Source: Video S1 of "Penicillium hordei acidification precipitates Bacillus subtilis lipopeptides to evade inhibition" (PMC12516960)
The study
The authors grow two plant-beneficial rhizosphere microbes, the fungus Penicillium hordei and the bacterium Bacillus subtilis, together on agar and ask how the small molecules they secrete shape the interaction, using mass spectrometry, imaging and bacterial mutants.

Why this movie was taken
It is part of the basic description of the co-culture. A single plate is filmed from above as a time-lapse. B. subtilis is on the left and P. hordei on the right; 1 µl of each was spotted 2.5 cm apart. The bacterium is most likely the wild isolate P5_B1, but the file caption does not name the strain. The agar appears to be potato dextrose agar with the pH indicator bromocresol purple, set to pH 7 at the start: purple above about pH 6.8, yellow below about pH 5.2. Co-cultures were incubated at 25 °C. No clock or scale bar is printed; the frame interval and total duration are not stated.

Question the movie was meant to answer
How do the two colonies, and the agar between and around them, change over time when the two species grow on the same plate?

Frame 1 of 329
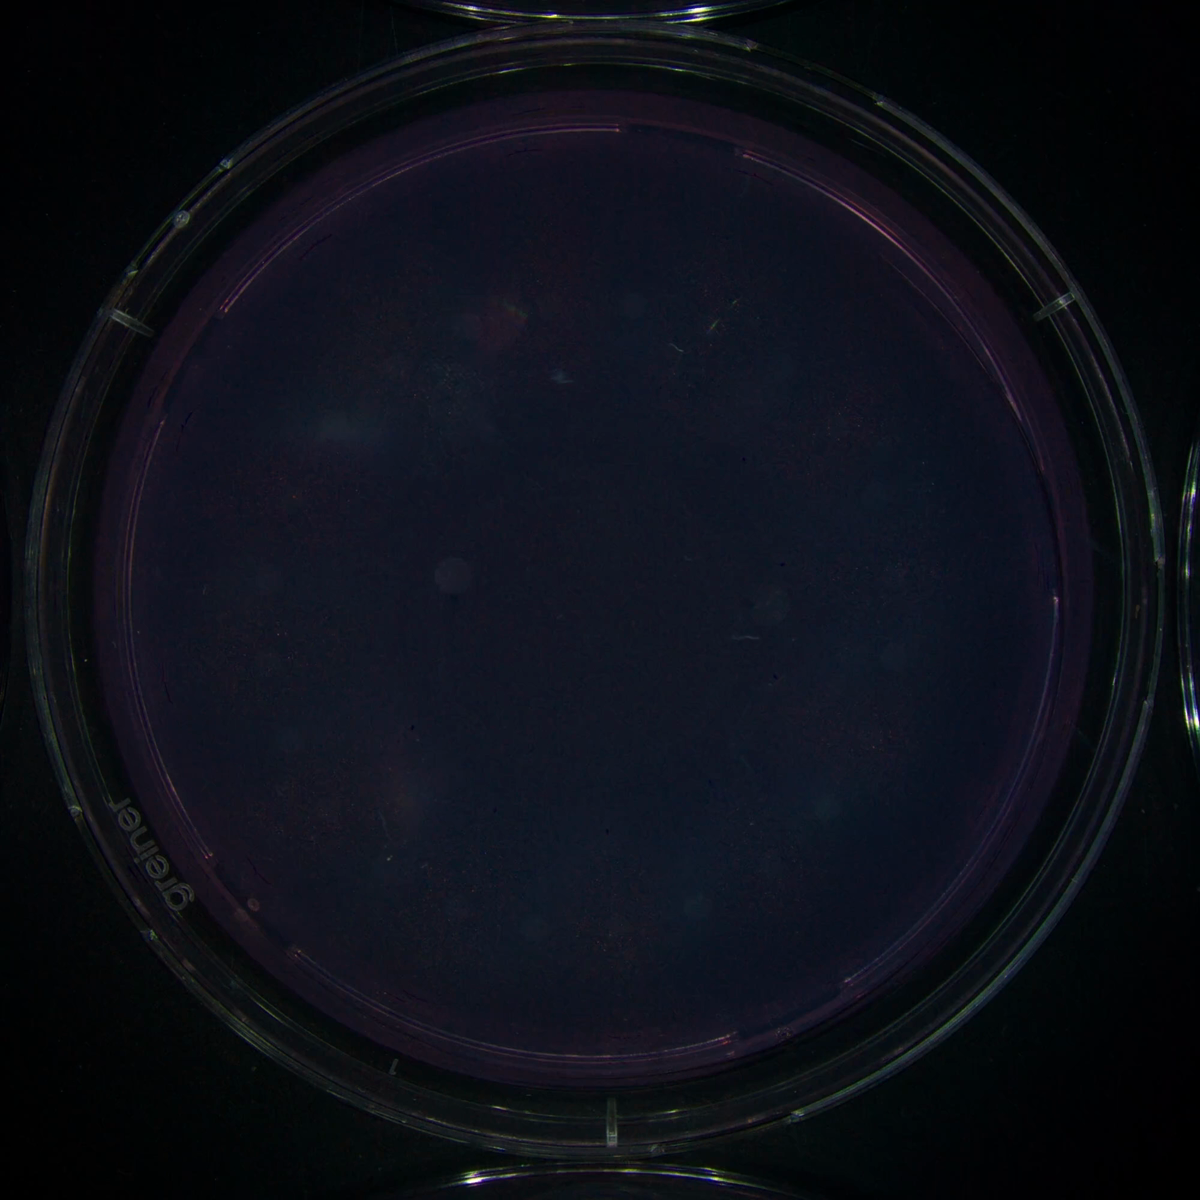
Two soil microbes have just been placed on a shared sugar-rich agar and neither has visibly grown yet. Bacillus subtilis is present only as a faint disc left of the plate centre, and the Penicillium hordei spot to its right is fainter still, presumably ungerminated spores.

From other work, B. subtilis divides quickly and builds a matrix-bound colony that spreads over the surface, while secreting lipopeptides such as surfactin and fengycin-type antifungals. Penicillium starts more slowly: its spores must swell and germinate, then hyphae extend at their tips and branch into a radial mycelium that later bears spores. Penicillia commonly acidify sugary media by releasing organic acids and by exporting protons as they take up ammonium. Bacillus can also release acids from sugar, and raises pH when it breaks down amino acids.

Bromocresol purple in the agar makes this chemistry visible. It is now in its deprotonated form across the whole plate, with no halo around either spot, which fits the starting pH of about 7 and means no detectable acid has been released. The experiment will therefore show who claims territory first, who changes the pH, and whether diffusing metabolites alter the neighbour before or after the colonies touch.

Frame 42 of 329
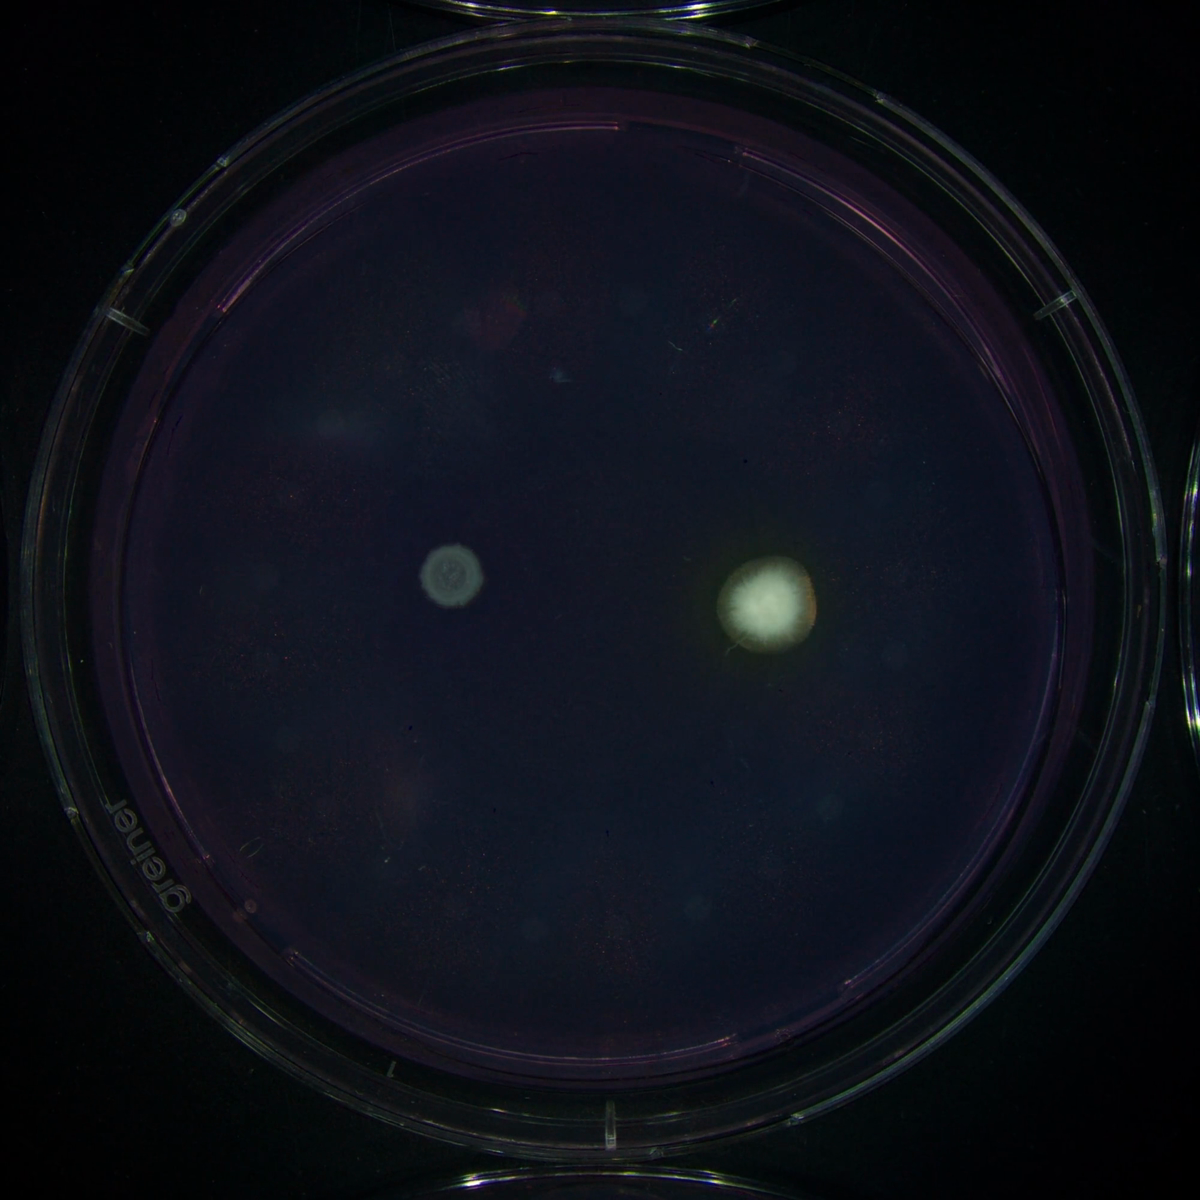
Both microbes have now acidified the agar, but only the fungus keeps doing so. Bromocresol purple first becomes faintly protonated under and just around *B. subtilis*, from about frame 7 and most strongly near frames 9 to 13. It recovers by about frame 20, and by frame 35 the agar there is slightly less acidic than at the start. Overflow acid such as acetate, later offset by acetoin synthesis, would fit; *B. subtilis* biofilms in other work acidify and then restore their surroundings in this way (PMC10936434). The colony meanwhile thickened, then widened slowly from about 3 to 5 mm judging by the 2.5 cm spotting distance. Its faintly ringed interior and slightly scalloped margin probably mark early matrix-supported biofilm growth.

*P. hordei* became distinct later, then overtook the bacterium, expanding to about 8 mm. Its opaque centre is probably dense, branched mycelium with aerial hyphae, and its thinner margin the youngest hyphae advancing by tip growth. A lasting acidic halo appears beyond that margin only once the mycelium is dense, as expected if acid output must first overcome the medium's buffering. Organic acids or proton export could both explain it. Neither colony is clearly deformed toward or away from the other.

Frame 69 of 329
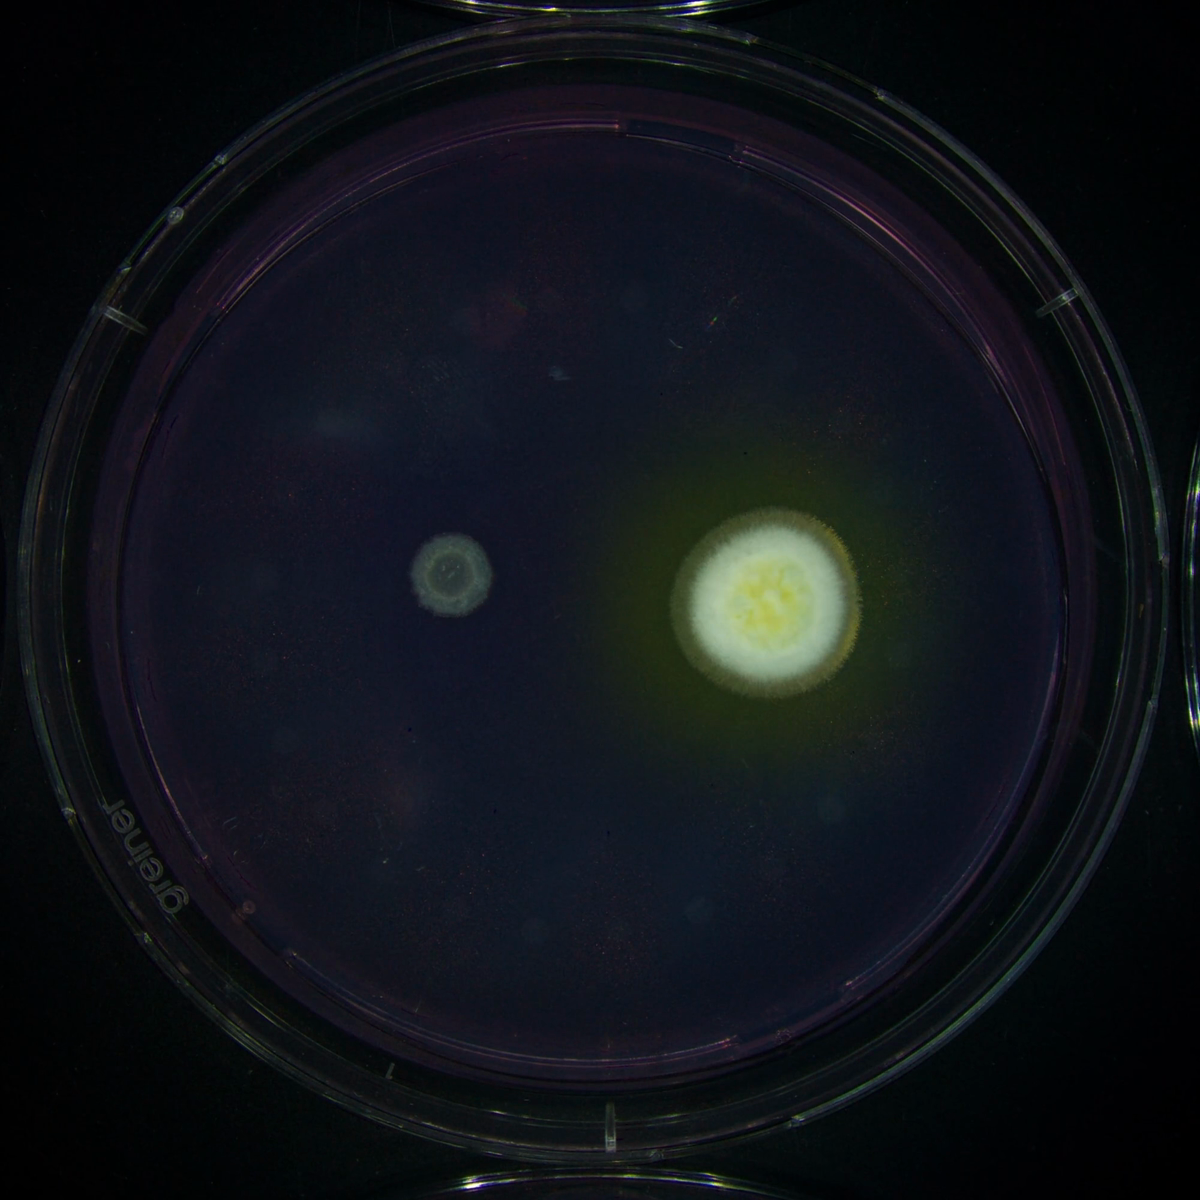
P. hordei is now expanding steadily while its older interior differentiates. The colony roughly doubles in width, from about 8 to 15 mm, at a nearly constant radial rate. That fits growth by hyphal tips in a peripheral zone, still fed by unused agar ahead. The thin, fringed margin keeps moving outward as dense white mycelium fills in behind it.

From about frame 60 the oldest mycelium becomes patchily coloured at the centre, probably through secreted pigment or exudate, although protonated dye taken up by the hyphae could look similar. Conidia cannot be identified at this scale.

Bromocresol purple becomes protonated more strongly and several millimetres beyond the hyphae, so acid output is outpacing the agar's buffering and diffusing outward. The acidic zone still stops short of B. subtilis, which only widens from about 5 to 6.5 mm and forms a clearer raised-looking ring. The fungal front facing it neither slows nor flattens visibly, so no inhibition is apparent across the remaining gap of roughly 14 mm.

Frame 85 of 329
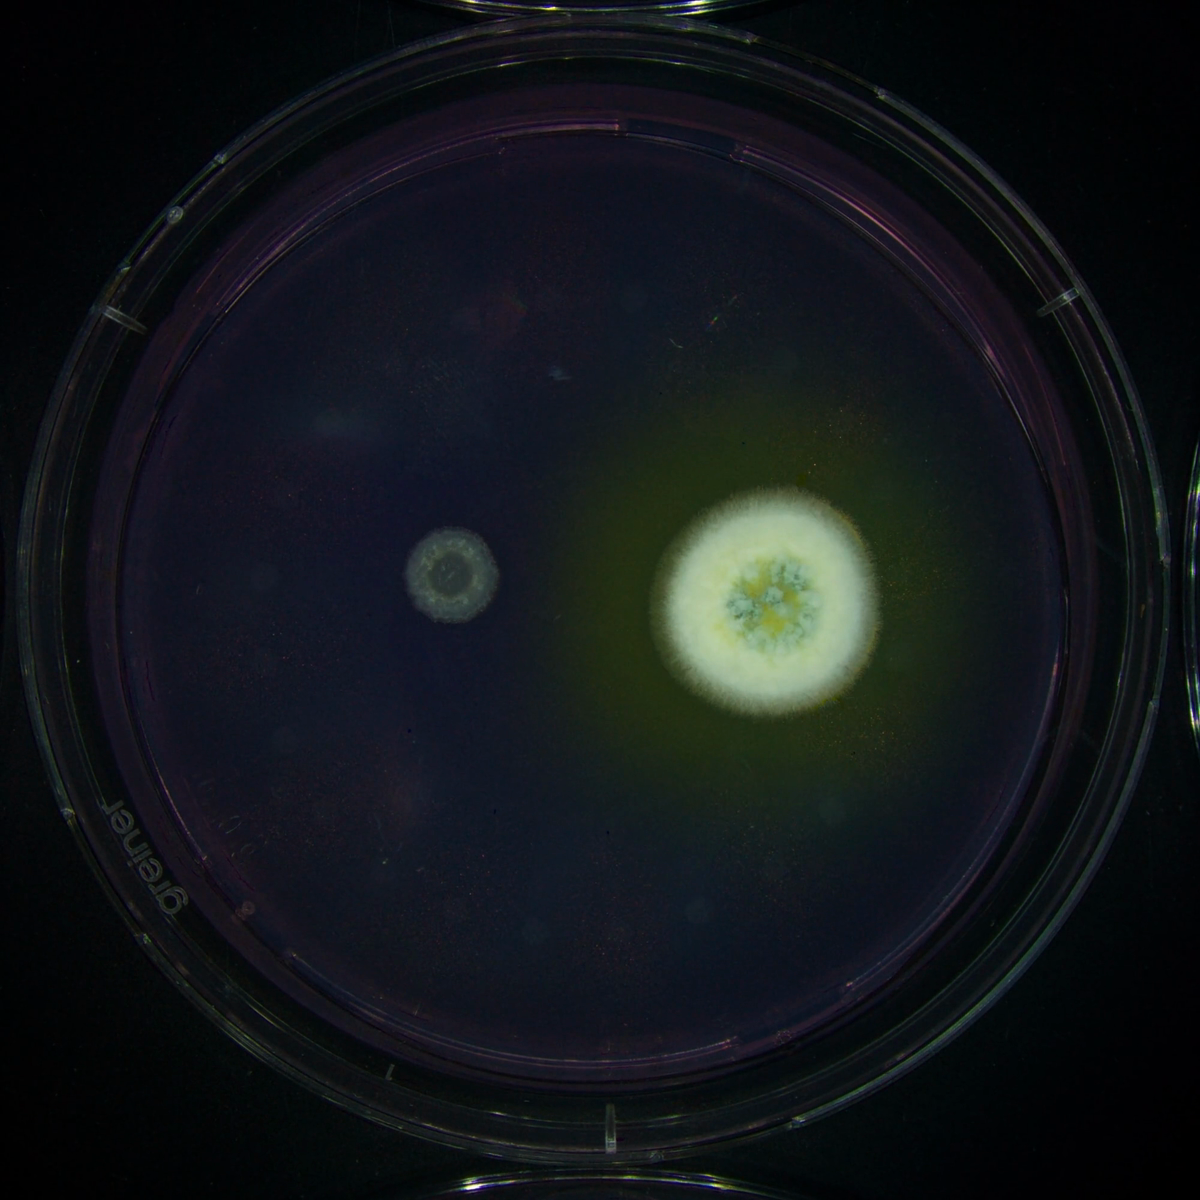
*P. hordei* has begun a new developmental phase, probably conidiation, in its oldest mycelium. From about frame 71, powdery-looking patches appear at the centre; they darken from about frame 77 and multiply until they mottle a zone about 8 mm wide. That is roughly the whole colony's size at frame 42, so hyphal age appears to set the timing, with local nutrient depletion and exposure to air as likely triggers. In other Penicillia, conidiophores bear chains of conidia with pigmented walls, which would give this colour. The earlier central pigment persists between the patches.

The margin still feeds outward growth: the colony widens from about 15 to 18 mm, advancing equally toward and away from *B. subtilis*. Bromocresol purple shows acidity spreading faster than the hyphae, to within roughly 4 mm of the bacterium. *B. subtilis* widens only to about 7.5 mm, with a thicker, granular rim around a thinner-looking centre, and the agar around it is not visibly acidified. Any interaction so far would be through diffusible or volatile molecules, but neither colony shows a directional response.

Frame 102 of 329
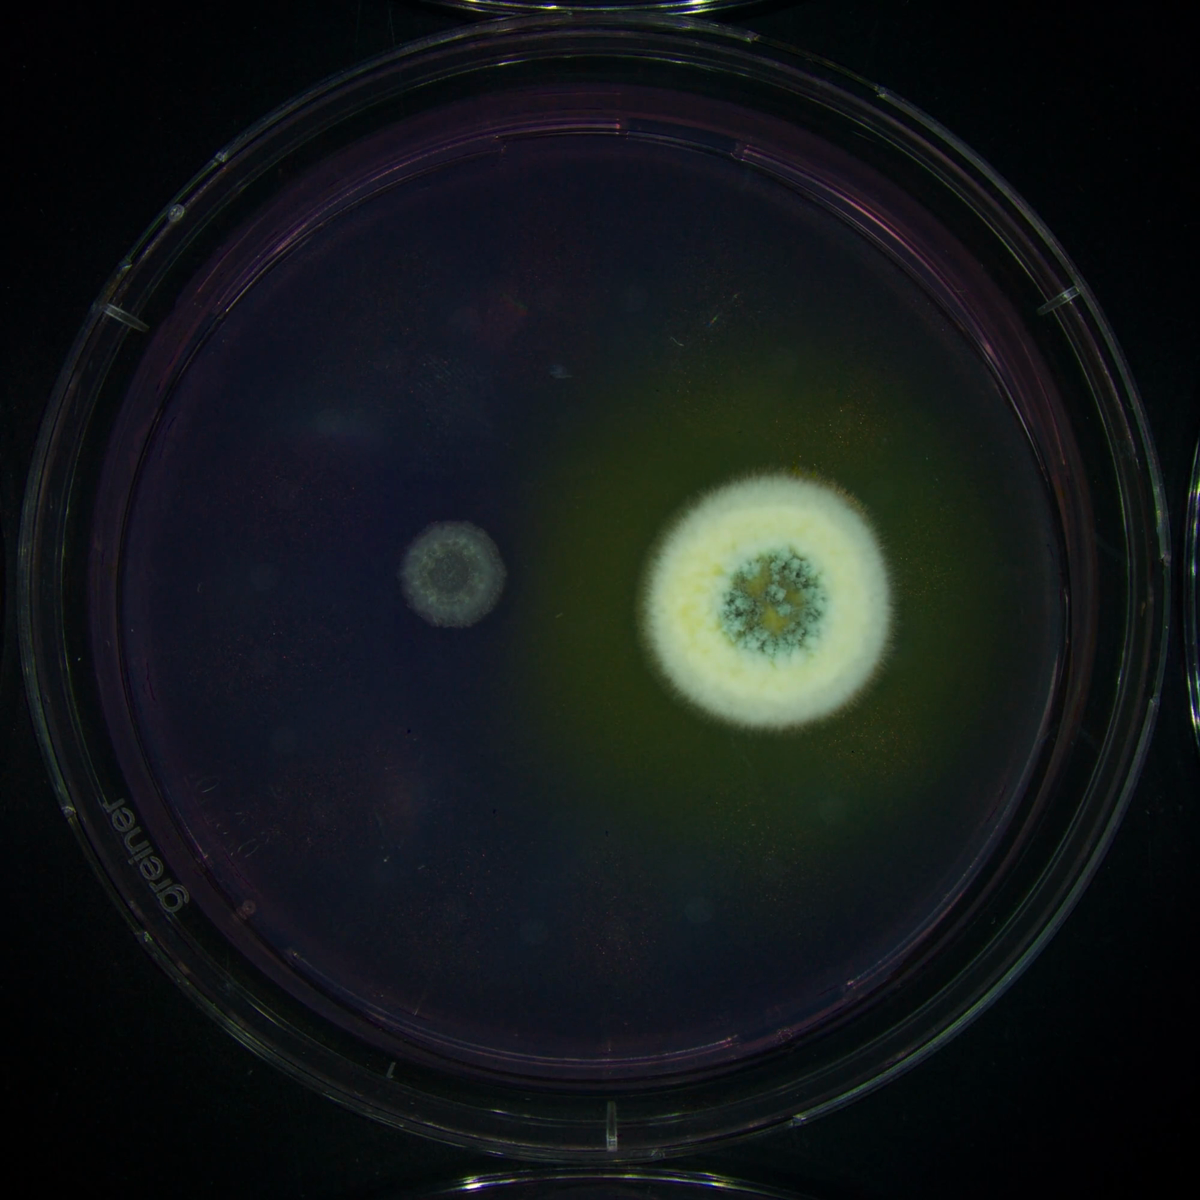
P. hordei is maturing its probable conidia in place faster than it recruits new mycelium into sporulation. The central patches darken and merge, while their zone widens only from about 8 to 8.5 mm. Wall pigment building up in ripening conidia would explain this. The slow spread weakens my earlier reading that hyphal age alone sets the timing, since the zone should then have reached about 12 mm by now. Local starvation or another cue probably matters too. The sterile mycelium around it gains faint pigmented flecks, somewhat clearer on the flank facing B. subtilis, but this is too slight to call a response.

Tip growth widens the colony from about 17.5 to 20 mm, still without slowing toward the bacterium. Bromocresol purple shows acid diffusing to within roughly 2 mm of B. subtilis, which nevertheless spreads from about 7.5 to 8.5 mm on all sides. The two colonies remain about 11 mm apart, so acid will probably reach the bacterium well before hyphae do.

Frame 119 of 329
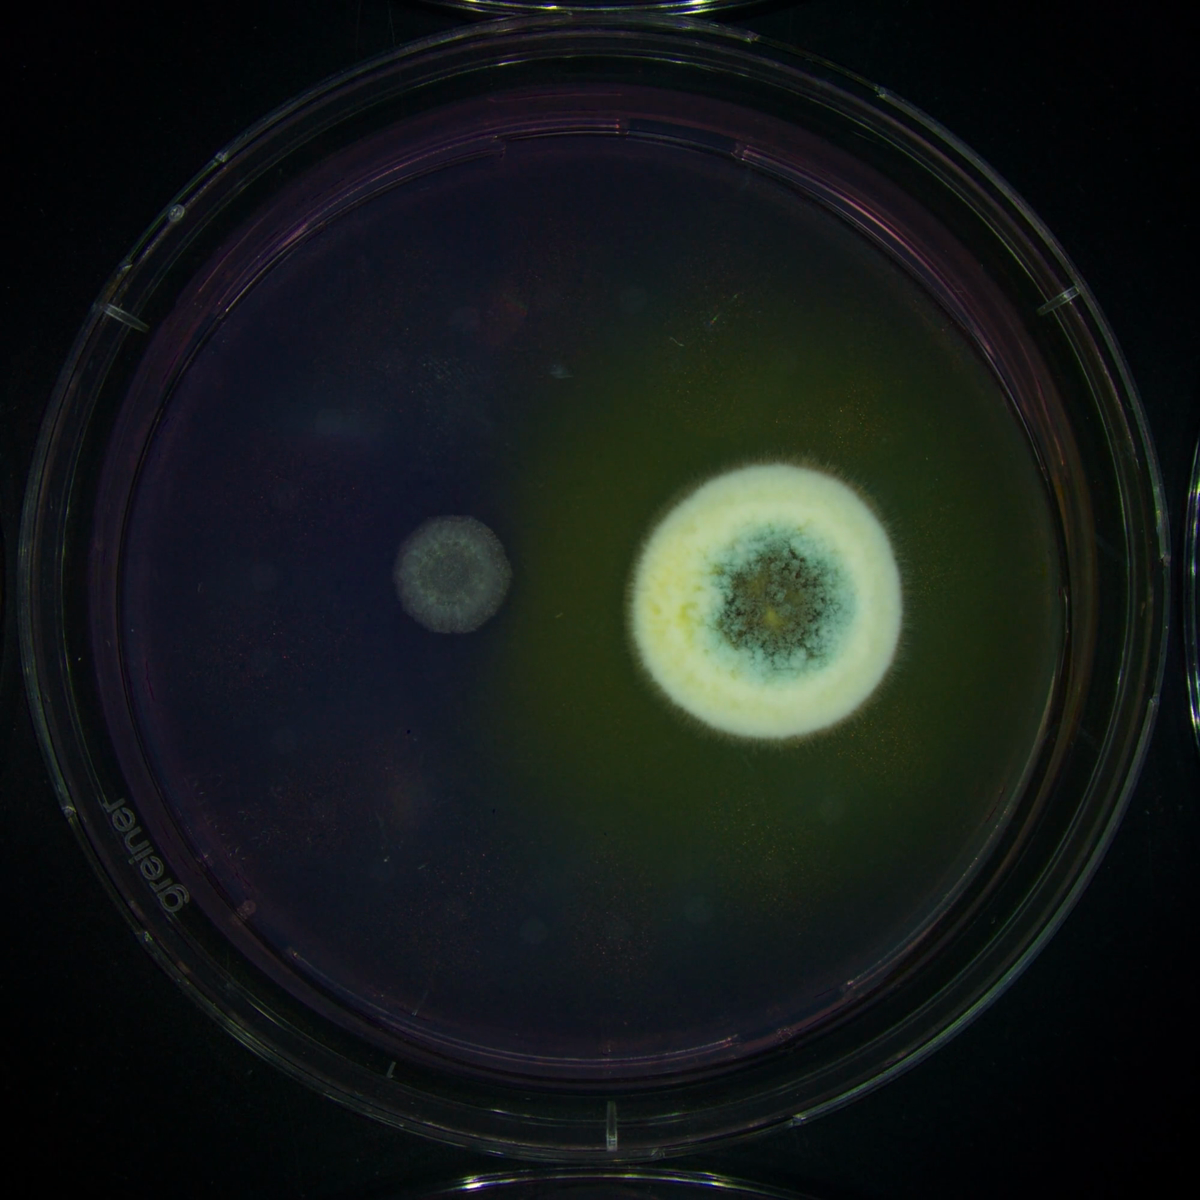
P. hordei has resumed recruiting mycelium into probable conidiation, and now does so unevenly. From about frame 111 a paler, newly pigmented fringe spreads around the dark centre, widening the zone from about 8.5 to 11.5 mm, so the earlier slow spread was a pause. The fringe reaches about 7 mm from the inoculation point on the flank away from B. subtilis, but only about 4.5 mm toward it. The facing flank instead keeps and deepens its patchy pigment, strengthening what I called too slight to be a response.

Diffusible bacterial metabolites could be delaying conidiation and shifting pigment metabolism there, but uneven nutrients, aeration or proximity to the dish wall could also contribute. Tip growth is not impaired: the colony widens from about 20 to 21.5 mm without retreating from the bacterium.

Bromocresol purple now shows the acid front almost at the B. subtilis margin, yet that colony still widens evenly, from about 8.5 to 9.5 mm. The gap remains about 9 mm.

